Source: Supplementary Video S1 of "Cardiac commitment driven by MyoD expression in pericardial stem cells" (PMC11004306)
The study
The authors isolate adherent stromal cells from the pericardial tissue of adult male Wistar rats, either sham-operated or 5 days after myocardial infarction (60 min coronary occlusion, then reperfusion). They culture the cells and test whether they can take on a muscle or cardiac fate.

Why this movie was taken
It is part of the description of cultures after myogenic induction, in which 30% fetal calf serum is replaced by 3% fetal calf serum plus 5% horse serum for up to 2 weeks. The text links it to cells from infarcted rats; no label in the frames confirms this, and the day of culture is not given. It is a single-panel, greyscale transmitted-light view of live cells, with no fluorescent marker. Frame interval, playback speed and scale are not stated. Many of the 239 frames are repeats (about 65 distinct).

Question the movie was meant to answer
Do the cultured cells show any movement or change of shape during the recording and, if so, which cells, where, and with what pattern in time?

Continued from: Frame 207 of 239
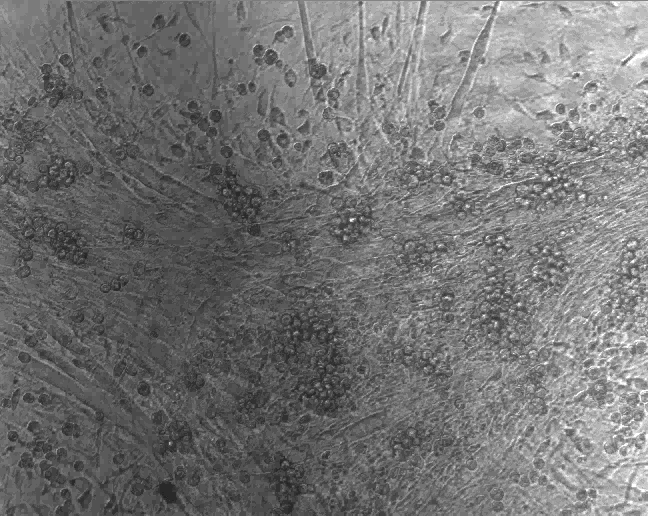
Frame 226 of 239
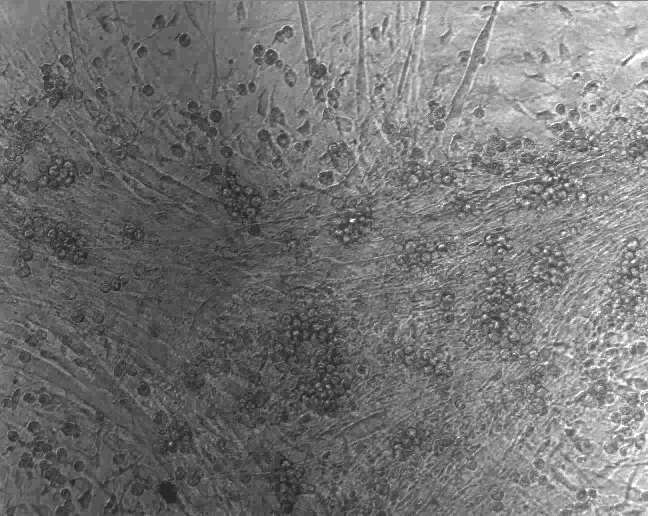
Contractions pass from one group to the next and then stop. After the last strap beat relaxes, the bundle parallel to the sparse margin shortens and stays short through two successive pictures, the second time it has clearly held its contraction. In the following picture it lets go and the thick strap-like cells, the far bundle and the middle of the sheet contract together, with the thin strap at the sparse margin bowing sideways as well. By the last frame all of them have relaxed.

The same order, with the bundle at the margin holding first and the broad contraction coming next, was seen once before. The first group might trigger the others, either by pulling on them or through a slow electrical connection, but two examples are too few to establish this.

The thick straps beat 15 frames after the previous time, so their rhythm is unchanged. The fainter bright edge beside the far cluster in the last frame is not accompanied by movement.

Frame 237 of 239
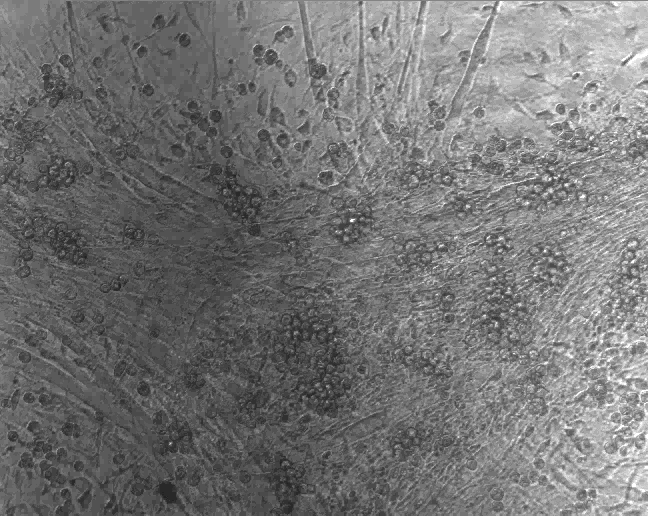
The thick strap-like cells beat one last time, 12 frames after the previous beat, with the middle of the sheet and its clusters drawn toward them and the far bundle at rest. The next and final picture shows them relaxed, in the same resting position as at the start of the beating.

Over the movie, this culture beats. The thick straps are the clearest source: sixteen contractions were caught, nearly all multiples of about 13 frames apart. The far bundle, the bundle parallel to the sparse margin and the thin strap at the margin contract at other times, sometimes alone. Nothing migrates or creeps between beats.

The movement shows working, cyclic contractile machinery, probably in muscle-like cells. It does not show whether they are cardiac, skeletal or smooth-muscle-like, and the rate in beats per minute is unknown because the recording speed is not stated. Calcium imaging with sarcomere and gap-junction staining would address identity and coupling.

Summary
The culture is a mechanically coupled sheet that contains several beating groups. Spindle-shaped pericardial stromal cells lie in bundles that change direction between regions, and rounded cells ride on top. Cells contract, relax fully and contract again in the same places and directions throughout the 239 frames (real time unknown), while bare areas and most single cells beside them stay still.

The thick strap-like cells of the bundle opposite the oblique ones move most. They snap toward the inside of their curve by up to about a fifth of a rounded cell's width, and usually the middle of the sheet moves toward them at the same time. The far bundle shortens along its length, its two ends converging. The bundle parallel to the sparse margin also shortens and can hold its contraction through two successive pictures. One thin strap at the margin bows sideways.

Each pull fades over a short distance, and everything returns to its resting place, so stromal neighbours and matrix probably absorb the force and recoil elastically. Brief, cyclic shortening of this kind fits calcium-driven muscle-like cells, although neither calcium nor sarcomeres are seen here.

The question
Yes, the cells move, and the movement is cyclic contraction with no sustained migration. The thick strap-like cells were caught contracting at frames 24, 36, 51, 62, 78, 104, 115, 130, 142, 157, 168, 184, 195, 207, 222 and 234. These times fit a cycle of about 13 frames; a beat expected near frame 90 was skipped or missed. Both ends of the far bundle converged at frames 5, 36, 62, 89, 115, 142, 176, 195 and 222, roughly every second strap cycle but less steadily, and at 5, 89 and 176 without the thick straps. The bundle parallel to the margin shortened at frames 1, 21, 39, 54, 134–138, 184 and 215–219. The thin strap bowed clearly at frames 5, 51, 58, 108, 149 and 222.

The broadest contractions, at frames 62, 142 and 195, joined the thick straps, the middle of the sheet and the far bundle. New pictures come only every three or four frames, so beat duration, conduction between groups and exact coincidence cannot be resolved, and some beats may be missing. The rate per minute needs the recording speed.

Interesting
The groups beat partly together and partly alone. Separate pacemakers with loose coupling are my preferred explanation, but occasional failure of conduction from one pacemaker, or a mechanical trigger, would also fit. Faster calcium imaging, with gap-junction block and blebbistatin in turn, could separate electrical from mechanical coupling.

The thick straps could be cardiac-like or skeletal-like. In adipose stromal cultures from mice, thick, multinucleated tube-shaped cells beat spontaneously and stopped when extracellular calcium was removed, a cardiac-like dependence (PMC4206990). The same test here, with troponin T, myosin heavy chain and nuclear staining, would be informative. In another study of pericardial cells from infarcted rats under the same low-serum induction, part of the culture beat (PMC10872698), so beating here is not unprecedented.

Rounded cells gather in clusters on the sheet and are carried by it both ways without changing their arrangement. In mouse adipose stromal cultures, round cells among spindle cells elongated into tubes and began to beat (PMC7810870). Some rounded cells here might be such precursors, but they could equally be proliferating, blood-derived or dying cells. Following marked rounded cells over days, with viability, CD45 and MEF2C staining, would help decide.

